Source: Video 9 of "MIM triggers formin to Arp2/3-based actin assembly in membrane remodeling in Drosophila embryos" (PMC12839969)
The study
The authors deplete or overexpress Drosophila MIM (DMIM) and actin regulators in syncytial embryos, where nuclei divide beneath a shared surface membrane, and study actin, endocytosis and the shape of the apical caps and furrows.

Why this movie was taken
It belongs to tests of how DMIM relates to the formin Diaphanous (Dia), which builds unbranched actin. A living embryo in nuclear cycle 12, stated to run from interphase to metaphase, expresses DMIM-mCherry (gray, brighter where there is more DMIM) from maternal Gal4, with Dia reduced by RNAi (dia i; DMIM-mCherry). The caption also describes DMIM-mCherry alone, but this file has one unlabelled field; it is taken to be the dia i embryo, which is not certain. Laser scanning confocal. The large panel appears to be the surface (grazing) view and the strips above and at right orthogonal (sagittal) views. The printed clock runs from 00:00 to 11:54 min:s over 15 frames, about 51 s apart if evenly spaced. Scale bar 5 µm.

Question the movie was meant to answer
Where is DMIM-mCherry over the division cycle when Dia is reduced?

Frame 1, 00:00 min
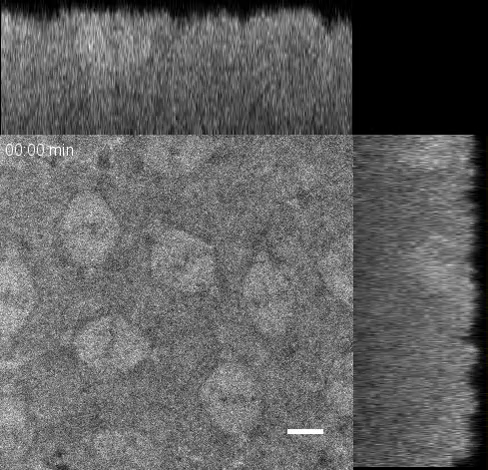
This is the cortex of a syncytial Drosophila embryo, where nuclei share one cytoplasm and divide just beneath a common plasma membrane. Normally, branched actin builds a cap over each nucleus in interphase. As mitosis proceeds, the caps spread and furrows descend between neighbours, keeping spindles apart. Dia is needed for furrow actin and also helps caps expand (PMC8149123). I-BAR proteins such as DMIM bind curved, phosphoinositide-rich membrane and can link it to actin. The experiment asks whether DMIM still finds its places in the cortex when Dia is depleted.

At the start, DMIM-mCherry is mostly diffuse in the cytoplasm and moderately concentrated in lens-shaped regions about 7–11 µm across. Several carry a darker band across the middle, best seen in the lowest complete one. These look like mitotic spindles whose aligned chromosomes exclude the protein, so the nuclei are probably near metaphase. That does not fit the stated interphase start; perhaps the movie opens in the preceding division. The spindle enrichment need not mean binding: in such embryos even plain cytoplasmic RFP collects in the nuclear regions at metaphase (PMC4359736).

The embryo surface bulges gently in the orthogonal views, and no DMIM lines separate the spindles. That says little about the furrows. In a DMIM-mCherry embryo from the same study without Dia RNAi, a membrane marker shows deep furrows at metaphase while DMIM is cytosolic, so at this stage DMIM is a poor furrow marker.

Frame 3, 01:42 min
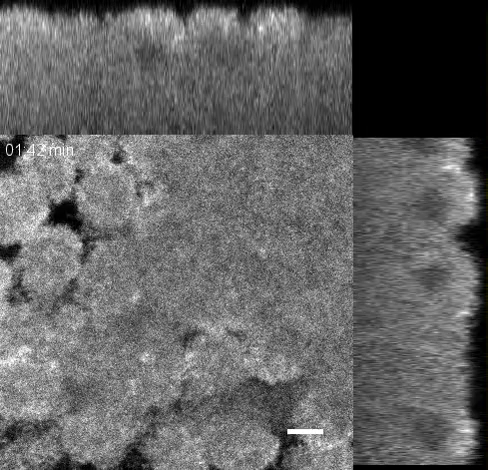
The nuclei have apparently left mitosis, and the cortex is building new apical caps over the daughters. By 00:51 the surface is beginning to bulge into domes, and by 01:42 neighbouring domes, about 7–9 µm across, are separated by dark grooves that are probably extracellular space dipping between them. Beneath several domes, the orthogonal views show dark round zones a few micrometres below the surface, most likely re-formed nuclei that are starting to exclude DMIM-mCherry. Under two minutes from metaphase to this state is plausible for these fast cycles, and supports the idea that the movie opened in the preceding division.

DMIM is now brighter in the apical cortex of the domes, with small patches at their surface and edges, so it can still reach the caps if this is the Dia-depleted embryo. In other work, disrupting Dia reduced cap area expansion by about a third but left Arp2/3 levels in the caps largely unchanged (PMC8149123). Caps built mainly by branched actin could therefore still recruit DMIM when Dia is low. The grazing plane cuts the curved surface unevenly, so the featureless area need not lack caps.

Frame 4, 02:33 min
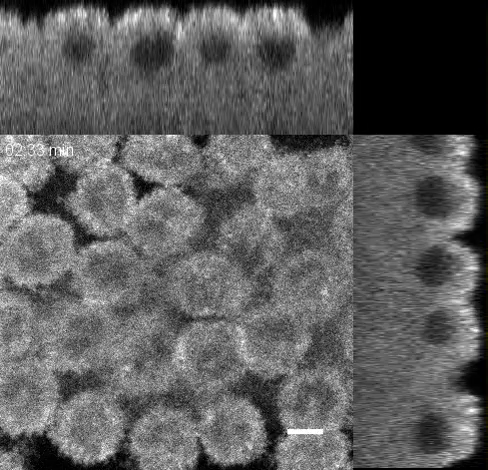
The embryo has entered interphase, and each nucleus now sits beneath its own well-formed bud of cortex. The nuclei have become sharply outlined dark spheres about 5–6 µm across, clearer and larger than the faint zones at 01:42. They are probably swelling as their rebuilt envelopes import protein while DMIM-mCherry stays in the cytoplasm, which strengthens the reading that mitosis had just ended.

The orthogonal views show previously flat cortex rising into domes too, so budding has spread across the field, now roughly 9–10 µm per dome. DMIM lines the tops and upper flanks of the domes as a patchy cortical layer; where the grazing plane cuts below the apex, this appears as a brighter rim around a dimmer centre. Cap growth, probably driven by branched actin, would push the membrane outward like this. If this is the Dia-depleted embryo, DMIM's cap recruitment survives. Grooves remain shallow, often wide, without strong DMIM-rich furrows, as expected this early in the cycle.

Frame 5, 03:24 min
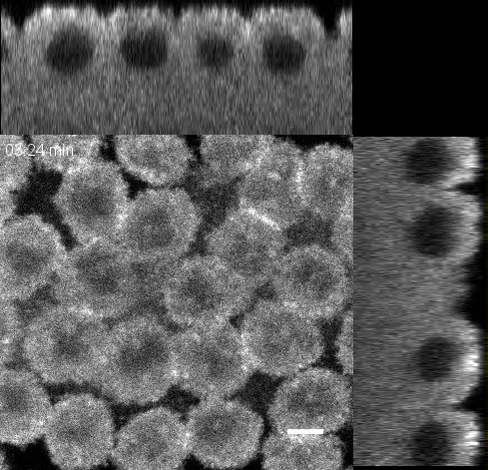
The buds are still growing and are now pressing against one another, and DMIM is starting to mark some of the contacts between them. Domes reach about 10–11 µm, and the wide spaces between them have narrowed to dark pockets, mostly at the corners where several buds meet. Where two buds abut, DMIM forms short bright lines, the clearest about 5 µm long. This could be early recruitment to the cap edge, where furrows later form, but two apposed membranes would also look brighter than one.

Nuclei have swollen slightly, to about 6–6.5 µm, consistent with continued import. The dim dome centres probably include the tops of these nuclei, so the earlier rim-and-centre contrast need not reflect cortex alone.

DMIM still coats the bud tops unevenly. Some grooves look sharper in the orthogonal views but remain shallow: this is bud crowding, not yet clear furrow descent. If Dia is depleted here, these contacts can acquire DMIM despite it.

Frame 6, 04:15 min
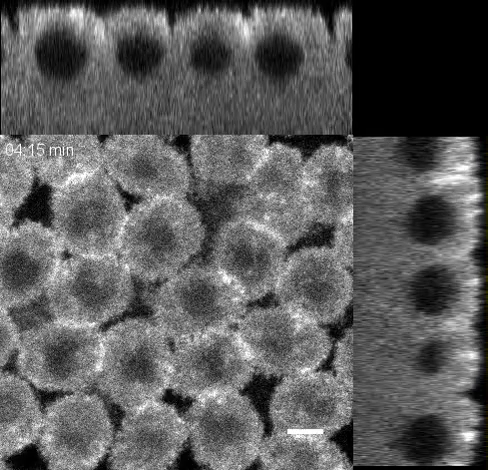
The buds are packing more tightly and flattening against one another, turning separate domes into a more continuous cortex. Their tops are flatter in the orthogonal views, and several grooves have narrowed to notches, although dark pockets remain at many corners. Continued cap expansion in a crowded layer could produce this. Buds and nuclei have also shifted unevenly by a micrometre or more, so the side section now crosses some different nuclei and cannot be compared bud for bud.

DMIM is becoming more evident between buds: bands extend inward from the surface beside the nuclei, roughly 3–6 µm deep. These may be early lateral membranes, but obliquely cut, apposed cortices would look similar. The clearest contact line at 03:24 is gone while others have brightened, so individual contacts are not yet stable DMIM sites, or they have moved out of plane. The nuclei have reached about 6.5–7 µm, consistent with continuing interphase. If Dia is depleted, it has not prevented bud packing or DMIM enrichment at contacts so far.

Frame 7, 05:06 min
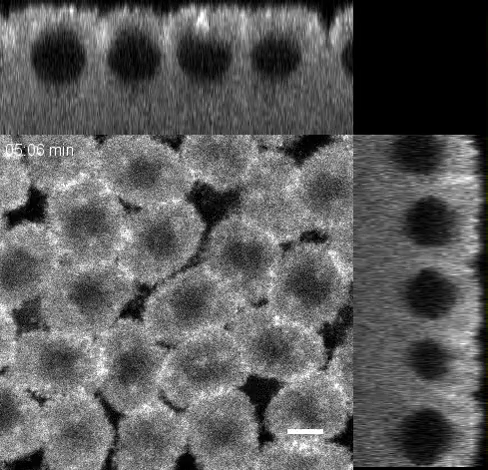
The buds continue to pack together, and their contacts are still remodelling. Around the central buds, a wide, hazy hollow has resolved into a dark corner pocket leading into a slit about 1 µm wide, while other pockets have shrunk. Lateral cap expansion could squeeze the grooves this way, although a small shift in the imaging plane could also clear the haze. The orthogonal views show mostly flatter bud tops and no general deepening of open grooves.

DMIM at the surface has become more even: the bright line between two central buds has broken into faint patches, and the surface patches in the side section have dimmed. This supports short-lived enrichment or movement of the contacts out of plane. Below the surface, however, the bands between nuclei are as strong as at 04:15, averaged over the gaps that each section crosses. DMIM is therefore being held along the sides of the buds even while individual bright spots come and go.

Most sectioned nuclei now measure about 7–7.5 µm, consistent with continued import. One has a bright DMIM patch just above its flattened top, perhaps cap membrane or material near a centrosome; nothing here identifies it. If Dia is depleted, tight packing and lateral DMIM persist without strong DMIM lines at every contact.

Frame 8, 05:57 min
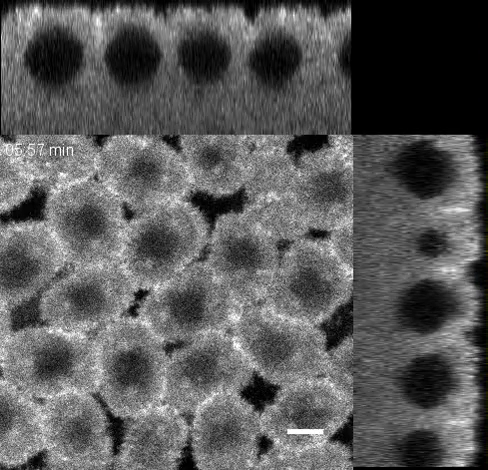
The buds are sealing more of their shared borders, and DMIM is becoming better organised along their edges. The slit between central buds that was open at 05:06 has largely closed, leaving only a small remnant, while the larger corner pockets persist. Continued lateral cap expansion would close two-bud contacts before the corners.

DMIM now outlines many buds with a thin, more continuous rim, and in the side section it forms compact streaks between nuclei, reaching roughly 3–6 µm below the surface. These look more like early lateral membranes than the earlier hazy bands, although this section crosses different nuclei, one only near its edge, and two pressed membranes would still look bright. Grooves remain shallow.

The largest nuclei reach about 8 µm, consistent with interphase import. The bright patch above one nucleus has gone, so it was transient or left the section. If Dia is depleted, DMIM can still gather at bud edges.

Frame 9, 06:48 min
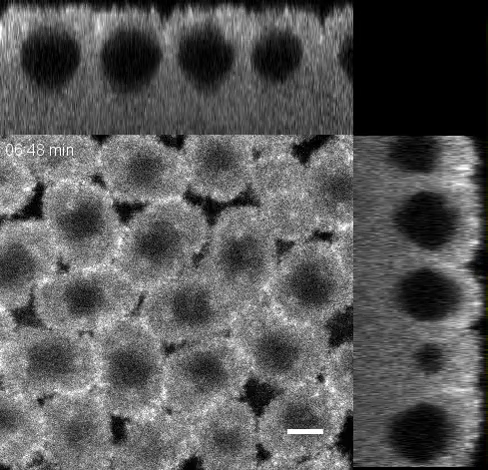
The nuclear envelopes are still intact, and the buds are exchanging contacts rather than sealing steadily. The remnant between the central buds has thinned to a short slit, and a long gap near the lower edge has shortened to a compact pocket. Meanwhile, a small corner pocket in the upper left has widened to roughly 4 µm and a few tiny ones have appeared, so the total open area has barely changed since 05:57. Cap expansion, with buds jostling as they share a limited surface, could close some borders while pulling others apart, so the sealing at 05:57 was local and partly reversible; a slight change in depth could also contribute.

DMIM still outlines many buds, but patchily. Individual streaks between nuclei look different because the sections cross different nuclei, yet their average strength has hardly changed, so DMIM is being maintained along the sides of the buds. The largest nuclei, about 8–8.5 µm, remain sharply outlined and exclude DMIM. That shows a closed envelope, which fits interphase or prophase; nothing here reports chromosome condensation. If Dia is depleted, DMIM persists at bud edges and lateral contacts.

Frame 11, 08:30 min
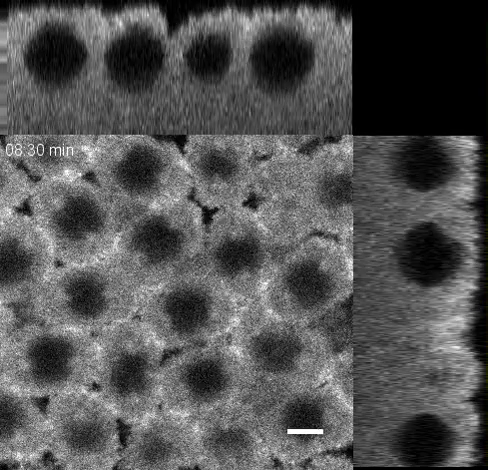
The nuclear envelopes remain closed, so the embryo is in interphase or already in prophase, and its buds have closed much of the remaining space between them, making a more continuous cortex. The large pocket among the lower buds is nearly gone by 07:39, and the branched upper one shrinks by 08:30 to a small Y-shaped junction. Cap expansion probably helps squeeze these corners shut. However, the nuclei also look broader and darker in the surface view, so the plane may now cut deeper, below the floors of some shallow pockets; this would exaggerate the closure.

DMIM remains in patches at contacts and along the apical cortex, and the bands between nuclei are as strong as at 06:48, although bud rims are less distinct in the surface view at 08:30 than at 07:39. One open groove reaches roughly 3–4 µm deep, yet others are shallow. Furrow length cannot be read from these notches: in a DMIM-mCherry embryo from the same study without Dia RNAi, a membrane marker shows tightly closed furrows about 7–8 µm deep beneath equally shallow notches. The largest nuclei measure about 9 µm and still exclude DMIM, giving no sign of envelope opening. If Dia is depleted, DMIM keeps its cortical and lateral association up to this point.

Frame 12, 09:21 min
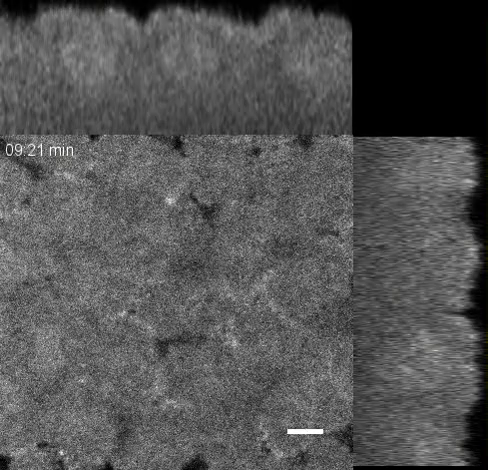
The nuclear envelopes have opened, marking the passage from prophase into prometaphase: within 51 s, every nucleus has lost its barrier to DMIM-mCherry. The sharply bounded spheres that excluded it are gone from the surface view and both orthogonal views, so a depth shift cannot explain their loss. Drosophila syncytial nuclei undergo semi-open mitosis, in which the envelope first becomes leaky near the spindle poles. Mixing of soluble DMIM through such openings would be this fast, and the shared cytoplasm carrying mitotic kinase activity would explain the near-synchrony.

Broad zones about 7–8 µm across beneath the domes are now slightly brighter than their surroundings, resembling the opening frame and supporting its mitotic reading. Spindle binding and soluble accumulation remain indistinguishable.

In the same interval DMIM leaves the cortex. Bud rims fade to scattered spots and faint lines, and the cap signal relative to deep cytoplasm drops by almost a fifth in both side views, to about its level in the opening frame. The deep signal falls only 3–4%, so general dimming is not the main cause. This is the normal DMIM cycle: other embryos in the study, without Dia RNAi, also lose cortical DMIM around envelope opening. The missing DMIM lines therefore reflect release and do not show that furrows are absent.

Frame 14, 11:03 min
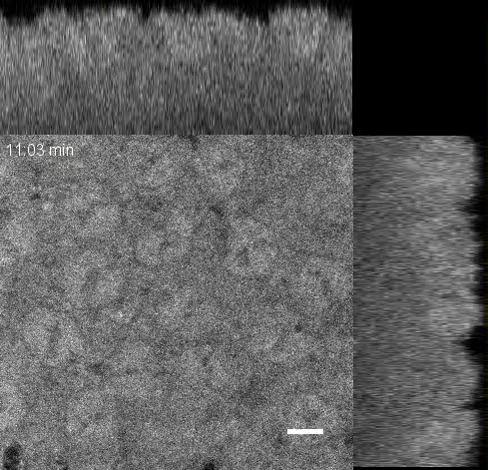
The nuclei have progressed from envelope opening to what looks like prometaphase or metaphase. Small dark patches appear within the DMIM-bright zones by 10:12, and at 11:03 several zones, about 7–9 µm long, carry a dark central patch or band 1–2 µm wide. Condensed chromosomes gathering at the spindle equator would exclude DMIM-mCherry in this way, matching the opening frame, although without a chromosome marker the exact stage is uncertain. No zone has clearly split, so anaphase is not evident.

DMIM stays off the cortex: bud-edge patches have dwindled to a few faint spots, and the side views show no bright cap layer or lateral lines. The surface view now cuts spindles rather than bud rims, which probably also explains much of the apparent pocket closure. Open notches persist, the deepest about 3 µm. They cannot show whether furrows descended between the spindles, because closed membranes leave no gap and DMIM no longer marks them. In a DMIM-mCherry embryo from the same study without Dia RNAi, DMIM lines vanish at this stage although a membrane marker shows furrows at their brightest and still about 7–8 µm deep. The loss seen here is therefore expected and gives no evidence for poor furrowing.

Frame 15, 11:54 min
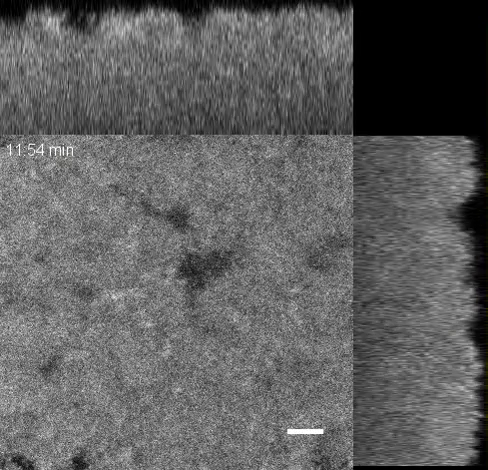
The spindle regions have lost their definition: the DMIM-bright zones and their dark chromosome-like bands are no longer distinct in the surface view, and the bright zones are more diffuse in the orthogonal views. The nuclei may be leaving metaphase, but no paired daughter zones show anaphase. A shallower plane through the cortex could also hide the spindles.

Open grooves have reappeared between the buds, including a branched pocket about 7–8 µm across and a smaller one with a thin groove running from it. That supports the earlier suspicion that much of the closure at 11:03 came from the depth of the section. Some real reopening is possible if the cap cortex is relaxing. Open grooves still reach only about 3 µm.

DMIM shows a few faint surface patches, brightest beside a groove in one side view, much as at 00:51 after the previous metaphase. They may be the first return of DMIM to the cortex, which occurs late in mitosis in other embryos of the study without Dia RNAi, but the average cap signal has barely risen. If Dia is depleted, DMIM has followed the usual course: cortical while the envelopes were closed, cytosolic afterwards. Whether the amount or evenness of cortical DMIM differs needs a matched control.

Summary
In this syncytial embryo, each nucleus organises the cortex above it into a bud, and the cell cycle resets that cortex. At 00:00 spindle-like zones with dark, chromosome-like bands suggest metaphase of the preceding division. By 03:24 the field holds roughly twice as many buds as there were spindle zones, supporting a division in between. New domes rose from 00:51 to 02:33, probably pushed out by branched-actin caps, with DMIM along their tops and flanks.

From 03:24 to 08:30 the buds crowded together, flattened and closed most gaps, sometimes reversibly, while nuclei grew from about 6 to 9 µm and excluded DMIM; the later part probably includes prophase. DMIM gathered patchily at bud edges, and bands between the nuclei strengthened by 04:15 and then held steady. By 09:21 the nuclei had lost their barrier, apparently all within 51 s, and DMIM left the cortex in the same interval. Chromosome-like bands appeared by 11:03. At 11:54 the spindle zones were indistinct and shallow grooves were open. Anaphase was not seen.

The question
If this is the Dia-depleted embryo, DMIM-mCherry is cortical while the nuclear envelopes are closed and cytosolic afterwards. It lies in apical caps (from 02:33), patchily at bud edges, and in bands reaching 3–6 µm between nuclei (04:15–08:30). In mitosis it is mostly diffuse and slightly brighter around spindles (09:21–11:03), with only faint cortical spots.

The same cycle occurs in DMIM-mCherry embryos of the study without Dia RNAi, so the timing of DMIM recruitment and release does not visibly depend on Dia here. The absence of DMIM lines in mitosis is normal and says nothing about furrows: in such an embryo a membrane marker shows deep furrows at metaphase after DMIM has gone. Whether Dia loss changes how much DMIM is cortical, or how evenly it is spread, cannot be judged: the other embryos differ in genotype and imaging, the knockdown is not shown, and there is no membrane marker.

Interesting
1. DMIM-mCherry is slightly brighter around spindles in two successive mitoses (00:00, 09:21–11:03). The enrichment is fairly certain. Soluble accumulation is the simplest cause, because plain cytoplasmic RFP also collects in nuclear regions at metaphase (PMC4359736), and the study's Rac1DN embryo shows similar DMIM-bright zones. Binding to the spindle or its membranes remains possible. Compare mCherry alone at matched levels, and measure recovery after photobleaching.

2. Cortical DMIM drops as nuclei open (08:30 to 09:21): cap signal relative to deep cytoplasm falls almost a fifth, while deep signal falls only 3–4%. I am fairly sure this is release, and that it is part of the normal cycle. In the study's IBAR-CD embryo, which lacks the C-terminal WH2 region, some signal stays on the borders through mitosis, so release may depend partly on that region, perhaps through mitotic phosphorylation. Test phosphosite and WH2 mutants, with a membrane marker.

3. Bud contacts close and reopen (05:06–06:48) before most pockets shut by 08:30, while lateral DMIM stays steady. Dia loss could leave borders poorly stabilised, or normal caps may jostle this way. I am moderately sure of the remodelling, less so of each reopening because depth varies. Track borders with membrane and actin markers in control and Dia-depleted embryos, with rescue.

